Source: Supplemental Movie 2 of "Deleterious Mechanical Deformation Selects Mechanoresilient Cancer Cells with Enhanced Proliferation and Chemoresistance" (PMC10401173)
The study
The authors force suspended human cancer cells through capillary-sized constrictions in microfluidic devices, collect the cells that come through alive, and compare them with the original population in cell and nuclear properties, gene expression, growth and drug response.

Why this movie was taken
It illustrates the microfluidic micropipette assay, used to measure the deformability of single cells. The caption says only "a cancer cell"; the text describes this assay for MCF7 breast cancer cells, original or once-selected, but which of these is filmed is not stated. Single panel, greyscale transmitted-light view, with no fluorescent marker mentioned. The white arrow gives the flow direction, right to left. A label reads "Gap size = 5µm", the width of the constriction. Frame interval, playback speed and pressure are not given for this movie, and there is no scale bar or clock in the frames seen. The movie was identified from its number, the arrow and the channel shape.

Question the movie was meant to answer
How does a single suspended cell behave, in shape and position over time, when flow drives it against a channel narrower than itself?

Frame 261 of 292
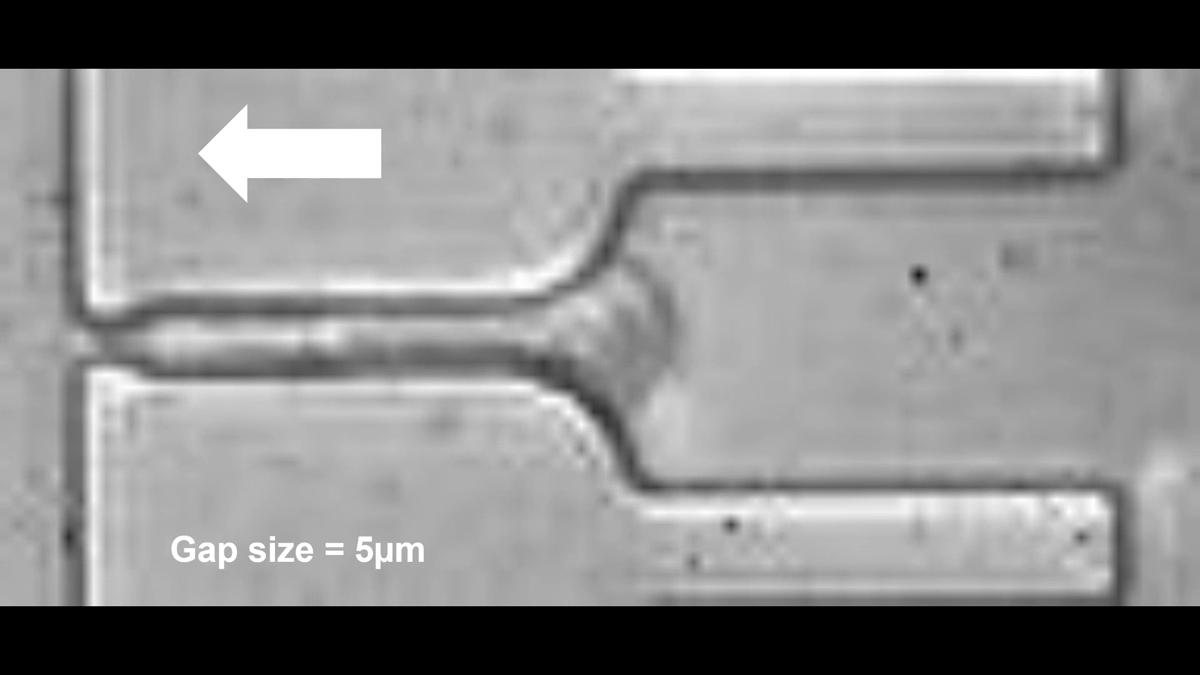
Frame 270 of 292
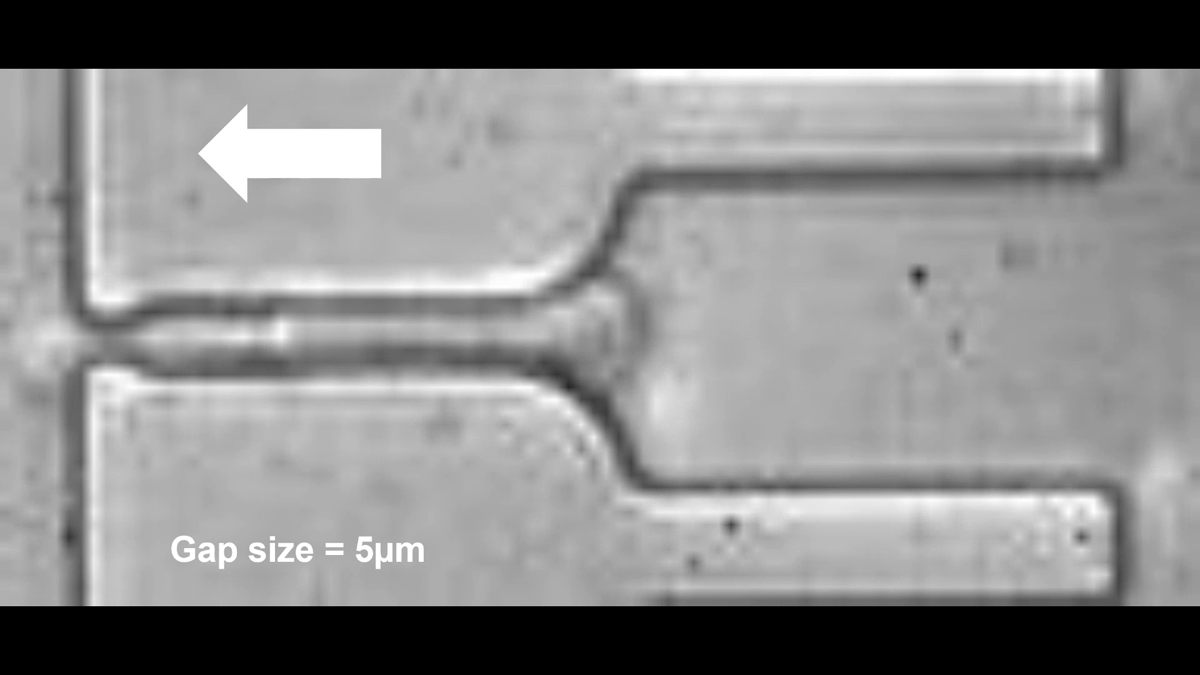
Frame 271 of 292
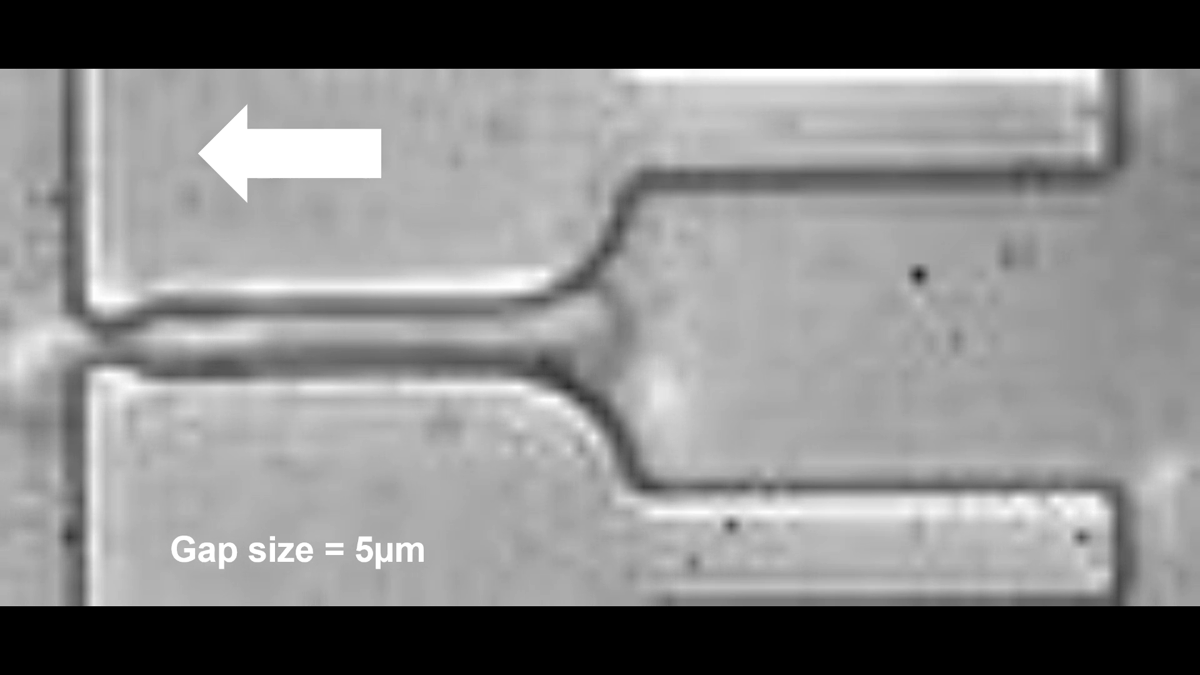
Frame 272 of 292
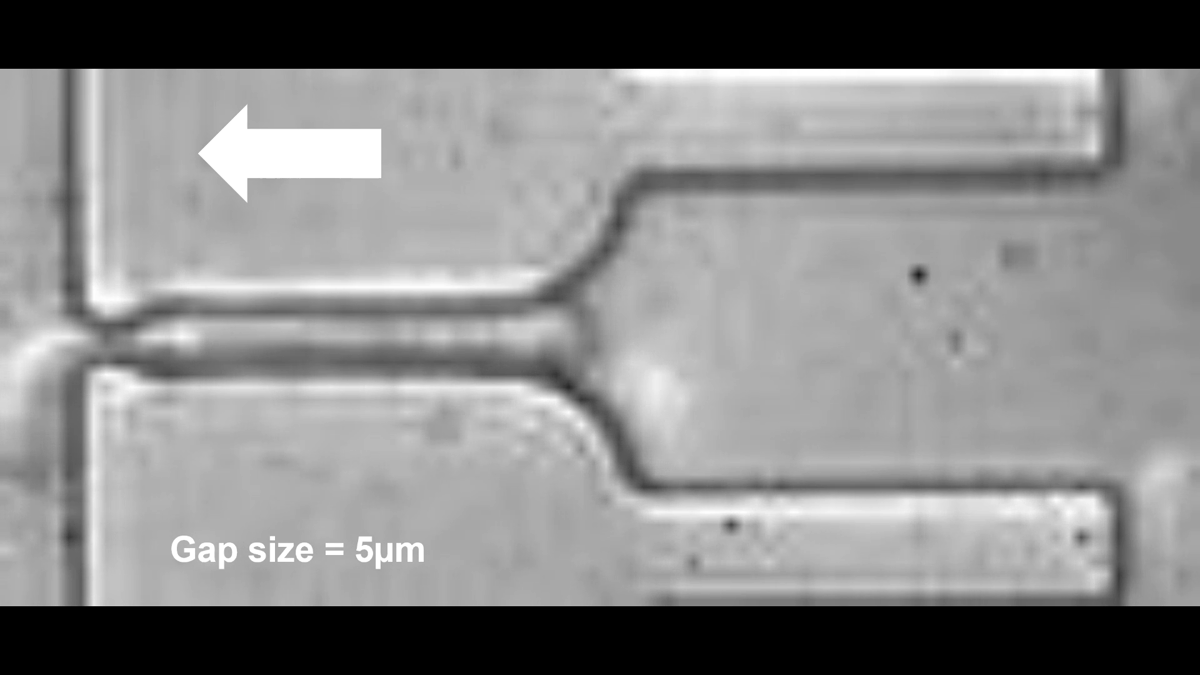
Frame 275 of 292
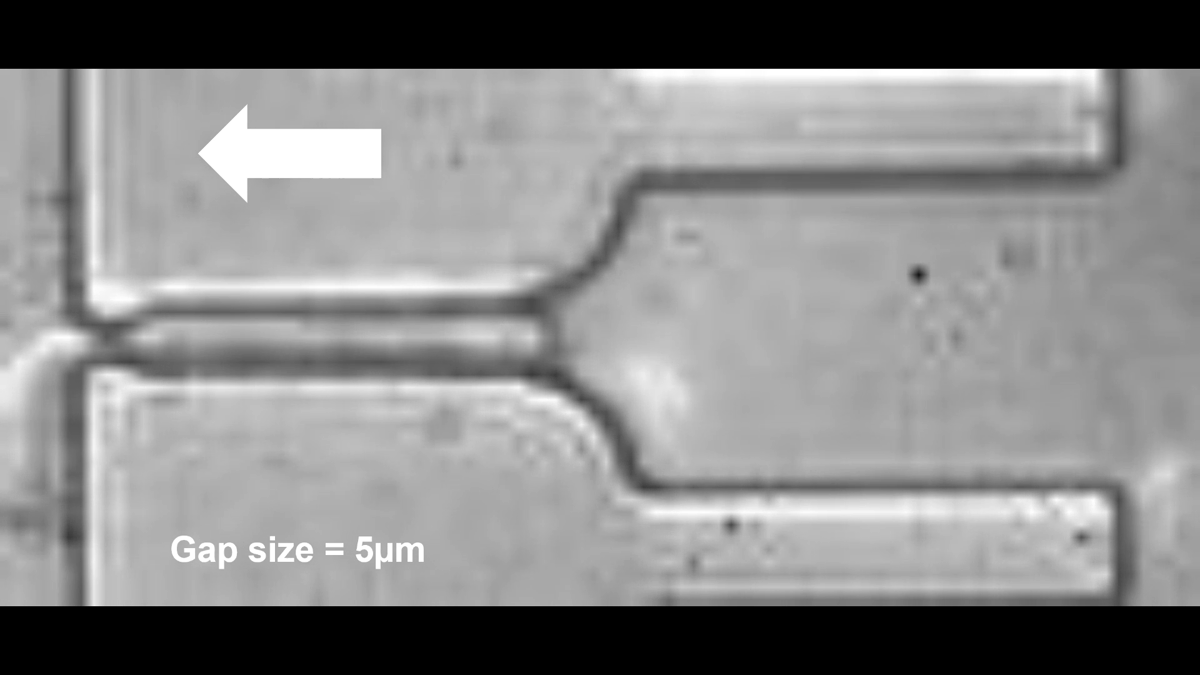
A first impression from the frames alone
Slow creep turns into a sudden release just after the tip appears beyond the neck. Seen: material first appears beyond the neck at about frames 262-264. The rear then advances about half a channel width over frames 261-270, about 0.4 in the next frame and about 0.7 in the one after. A shrinking rear cap moves faster even at constant volume flux, so rear speed alone could mislead. The border inside the constant-width channel, however, speeds up from about 0.7 channel widths over 34 frames to about one width over nine frames, then about one width in a single frame. The volume flux therefore really jumps. Known: a liquid-like body with surface tension is opposed most when its front cap is most curved in the tightest gap, and can jump forward once the cap widens. Inference: the front passing the neck may trigger release, in place of or together with the shrinking body or a yielding nucleus. A change in pressure is not excluded.

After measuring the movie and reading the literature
Squeezed cell creeps, lurches, then stops again
In one filmed cell pushed into a narrow channel, slow creep turns into a quick lurch and then a stop with the rear just inside, and whether the tip slipping out of the far end causes the lurch is untested.

What triggers the lurch is untested. Pressure, cortical tension and the nucleus are not recorded in this movie, and it shows one cell. The one control that could be run came out against the proposed trigger.

Seen: a suspended cancer cell enters a narrow channel quickly, creeps for about 200 frames, then lurches in and stops. Texture inside the constant-width channel, where speed follows volume flux, moves 0-1.7 px per frame during creep, 2-4 px between frames 255 and 264, 8-11 px between 267 and 270, then about 39, 55 and 30 px in three frames (the two fastest values match poorly). The rear edge shows the same jump. Drift, repeated frames and wall movement do not explain it.

The first reader's order needs changing. The mild rise starts at about 255-258, before the tip is detected outside at 263-264. Neck detections spread over 252-260, so arrival at the neck and the rise cannot be ordered. The steepest steps come 6-9 frames after emergence. The cell then stops by 275-276 with its rear at the channel mouth.

The control is Movie 3: one MCF7 cell, no exit neck, flared outlet, a different device. Its interior also goes from 0.25-0.75 to about 42 px per frame. By eye its tip was in the flare by frame 150, some 260 frames before the jump. So in the one whole-cell movie that tests it, tip exit was not enough and a neck was not needed.

The likeliest cause, inferred, is ordinary capillary mechanics: less cap outside means less resistance to entry. Slit-droplet theory contains that opposition and a critical pressure. Several measurements sit badly with it. The rise starts at a larger residual cap than in Movie 3; Movie 3 slowed again at frames 375-385; and creep here nearly stalled at 180-192 and resumed. Cap loss at the jump is not independent evidence, since flux itself removes the cap, and my cap areas proved unreliable late in the movie. A pressure change therefore stays open; lanes run in parallel. A nucleus entering also stays open: in one lamin A/C movie the nuclear rear advances as it enters, but the reading then falls back when a fragment is left behind.

The paper gives one entry time per cell (Fig. S2c-e); no late acceleration is described in the passages read. The nearest opened paper is PMC10673488. What is left is a coincidence in one cell, of low novelty.

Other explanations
Tip through the neck as the main trigger: about 10%. For: neck detections (f252-260) overlap the first rise (f255-258); 1 cell. Against: Movie 3 (1 of 1) jumps with no neck and long after tip exit; here the steepest steps lag emergence by 6-9 frames. The lamin A/C movie does not test it: the material seen downstream from f144-146 is shed fluorescence and the cell tip is unlabelled.
Nucleus entering or yielding: about 15%. For: in 1 lamin A/C movie the nuclear rear moves from x 438 (f148) to 517 (f158) as the nucleus enters. Against: that rear reading then falls back to 490 at f159, when a fragment is seen left behind, so part of the record is a fragment and not the nucleus; no nuclear marker in the main movie.
Pressure or flow change: about 15%. For: many parallel lanes; speed varies without a visible cause in all three tracked movies (main f180-240; Movie 3 f350-385; lamin rear paused to about f109, then moving). Against: no other moving object in the field reports flow, so it can be neither shown nor excluded.
Editing or frame-rate change: about 5%. No repeated frames; uniform sampling cannot be verified.

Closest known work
Nearest opened: PMC10673488 (passages): theory of a droplet through a slit, in stages, with Young-Laplace terms and a critical pressure. Same: capillary opposition and a threshold. Differs: droplets, no exit neck, no cells filmed.
PMC9072532 (opened, passages): MCF-7 cells in capillary-shaped vessels, position against time, Newtonian-droplet model with linear and non-linear cells. Same: cell line, capillary-sized channel. Differs: low pressure over hours; no late jump in the passages read.
PMC10786721 (opened, passages): breast cancer cell entry time, position and length in constrictions. Differs: no neck or two-step release in the passages read.
PMC10366299 (opened, passages): cancer cell transit model with membrane and nucleus; about deformation, not a neck trigger.
PMC3603890: search listing only, not opened.
That entry into pipettes and constrictions is often fast-slow-fast is recalled knowledge; I opened no paper stating it. What is left as new is only the coincidence, in one cell, of a mild speed-up with arrival at the neck.

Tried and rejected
The bright-border track lost its feature after about f270; strip matching replaced it. Cap-area segmentation gave 27,000 px2 (f261), 22,300 (f270), 17,500 (f271), 11,000 (f272), but it also gave 11,600 at f287 and 8,000 at f291 with almost no cap left, so its error can reach 8,000 px2; I no longer rest any claim on it, and use the rear edge instead. Drift, repeated frames, brightness and neck-wall movement (0.75 px or less) do not explain the jump. Tracking the nucleus in Movie 6 as filed failed from lack of memory and was not repeated. Three further searches found nothing closer on the neck question; a check gave only a neutrophil model.

